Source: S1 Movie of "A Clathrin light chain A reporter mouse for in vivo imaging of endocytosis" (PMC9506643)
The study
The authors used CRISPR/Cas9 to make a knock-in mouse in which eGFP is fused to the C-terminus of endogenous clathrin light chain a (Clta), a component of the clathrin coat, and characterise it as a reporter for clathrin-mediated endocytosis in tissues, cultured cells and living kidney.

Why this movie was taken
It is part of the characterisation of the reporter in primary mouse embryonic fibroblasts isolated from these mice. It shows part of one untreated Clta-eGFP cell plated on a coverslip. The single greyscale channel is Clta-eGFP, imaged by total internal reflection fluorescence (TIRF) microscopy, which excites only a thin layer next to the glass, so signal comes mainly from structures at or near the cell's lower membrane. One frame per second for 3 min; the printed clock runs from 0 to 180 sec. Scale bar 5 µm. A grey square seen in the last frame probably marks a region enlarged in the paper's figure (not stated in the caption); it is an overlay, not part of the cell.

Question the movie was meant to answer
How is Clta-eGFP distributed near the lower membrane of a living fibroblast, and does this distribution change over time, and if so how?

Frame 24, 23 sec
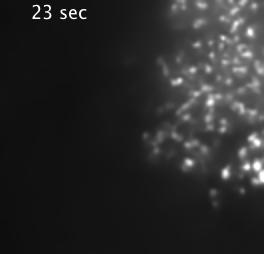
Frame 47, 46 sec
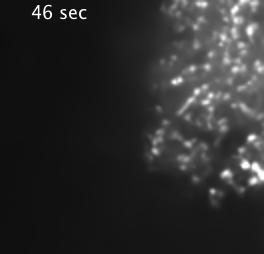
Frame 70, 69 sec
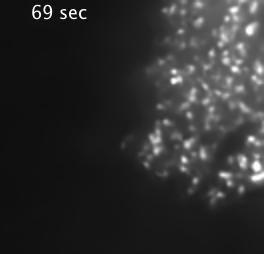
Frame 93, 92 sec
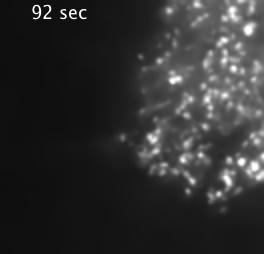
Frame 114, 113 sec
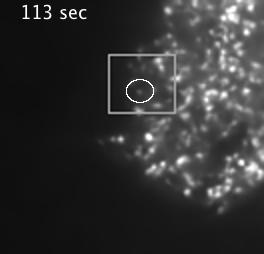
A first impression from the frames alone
One diagonal route carries clathrin again and again for about 150 s while the cell around it spreads and remodels. Seen: a diagonal row at nearly the same place and angle is visible at 5, 20-51, 56-72, about 108-118 and again about 159 s, changing between beads, a near-continuous line and near absence. The notes treat the early row and the 'long diagonal row' at 148-159 s as separate events, but the contact sheets put them on nearly the same axis. Known: turnover of individual coats is usually faster than this. Inference: a lasting structure (stress fibre, adhesion, stable microtubule, or long tubular endosome) organises clathrin there, so the site memory belongs to the track rather than to the coats.

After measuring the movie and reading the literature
One clathrin row stays put for three minutes
In one fibroblast, a slanted line of clathrin spots stays in nearly the same place for three minutes while its early spots are largely replaced once, but it never clearly empties and refills, and other lines in the same cell last just as well.

The test that would decide the proposed cause, imaging a second marker such as actin, paxillin or tubulin with clathrin, cannot be run on this single-channel movie. No other movie of the paper shows a fibroblast by TIRF. Everything below concerns one row in one cell.

Clathrin-coated pits on the adherent side of fibroblasts last about a minute and plaques several minutes (PMC2731173). The first reader saw a slanted row of clathrin return to the same place for about 150 s and proposed a lasting track.

The place is indeed kept. A row about 3.5 um long, beside the clathrin-poor cleft, is stronger over time than all of 300 random searches that allow the same small shifts. Its later form is offset by up to 0.3 um and turned by about 10 degrees, and the exact early axis is only at the 85th-95th percentile after 119 s. Drift, bleaching and repeated frames do not explain it.

It does not come and go. Kymographs show a smooth, changing line at about 20-60 s, then beads that drift together. The beads at 113 s are the beads at 159 s: 3 of 3, whichever linking rule is used. The earlier half is different. Of 5 spots present at 40 s, none reaches 113 s, or 1 of 5 with the loosest linking, whereas about 40-50% of spots in the whole cell do. So the row outlives most of its early spots once, unless tracking fails in the smooth phase. Long-lived spots alone cannot explain the whole period.

Is this line special? Of the 14 strongest early rows, chosen without regard to their fate, it is only about ninth in later strength. Spots on it live no longer than elsewhere (13 and 194 tracks, p=0.57). New spots after 60 s looked excessive, 6 against 2.1 expected, but leaving out possible broken tracks gives 2-3 against about 1 (p=0.06-0.28), within the range of the other 13 rows.

The row does lie on a step in background, brighter above and dimmer toward the cleft, in all nine time windows. I infer that it marks the border of an area seen less well by TIRF, where ordinary coats line up. A tubular endosome or tubular coat may account for the smooth phase. A track is possible but unsupported.

The source paper mentions only puncta that form and disappear and follows another spot; Fig 4 and S4 Fig contain no TIRF. Reused sites and long-lived coats are known, so what remains is a small case of a known kind.

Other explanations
1) A lasting linear structure (stress fibre, adhesion, substrate ridge) seeds new coats along this line: about 20%. For: the row survives loss of its early spots (0-1 of 5 linked); uncorrected late births 6 against 2.1. Against: corrected births 2-3 against about 1 (p=0.06-0.28) and not above the other rows; chosen after looking; no second marker.
2) A tubular clathrin-bearing endosome or tubular coat makes the smooth line at 20-60 s and is unrelated to the later beads: about 25%. For: changes shape within seconds and branches near 71 s; 0-1 of 5 spots at 40 s survive to 113 s. Against: beads lie on nearly the same axis; tracking is weakest in the smooth phase, so lost links could mimic turnover.
3) Chance alignment, drift, bleaching or compression: about 5%. Against: random lines weaker; no splice or bleaching. For: with about 14 rows to choose from, some persist.

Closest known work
Nearest: PMC2731173 (opened). On the adherent side of Swiss 3T3 fibroblasts pits last 64+-24 s and plaques 271+-141 s, and pits form in succession at single hot spots. Same: long-lived coats and reused sites. Different: point-like sites, not a row. Left as new: only that one row of about 3.5 um kept its place through about one replacement of spots in one cell.
PMC5511353 (opened): actin-controlled plaques are hubs for pit formation; no row followed in the passages read.
PMC10225744 (opened): flat clathrin lattices coassemble with reticular adhesions, opposed by fibrillar adhesions; different cells and geometry.
PMC10920918 (opened): focal adhesions convert to clathrin plaques; a possible scaffold, not tested here.
PMC13522860 (opened): review of tubular clathrin/AP-2 lattices and gyrating endosomal clathrin; may match the smooth phase.
PMC6148028 (abstract only): long-lived plaques on stiff substrates.

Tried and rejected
My first reading, that the row lasts 150 s because single spots do, failed for the early half: 0 of 5 spots at 40 s (1 of 5 with loosest linking) reach 113 s. Excess of new spots (11 against 3.4; 6 against 2.1 late) weakened to 2-3 against about 1. Longer lifetimes on the row: rejected, p=0.57. Left arm: its fixed axis falls to the 1st-11th percentile after 119 s; vertical arm shifts about 4-7 px and turns. Rotation about the same centre: the early axis wins by day of selection, but at late times lines at 165 deg score as high or higher (16.0-19.9 against 7.4-11.7 after 119 s). That goes against a unique axis. Ten searches found no followed row; they reach only titles and abstracts of open papers.

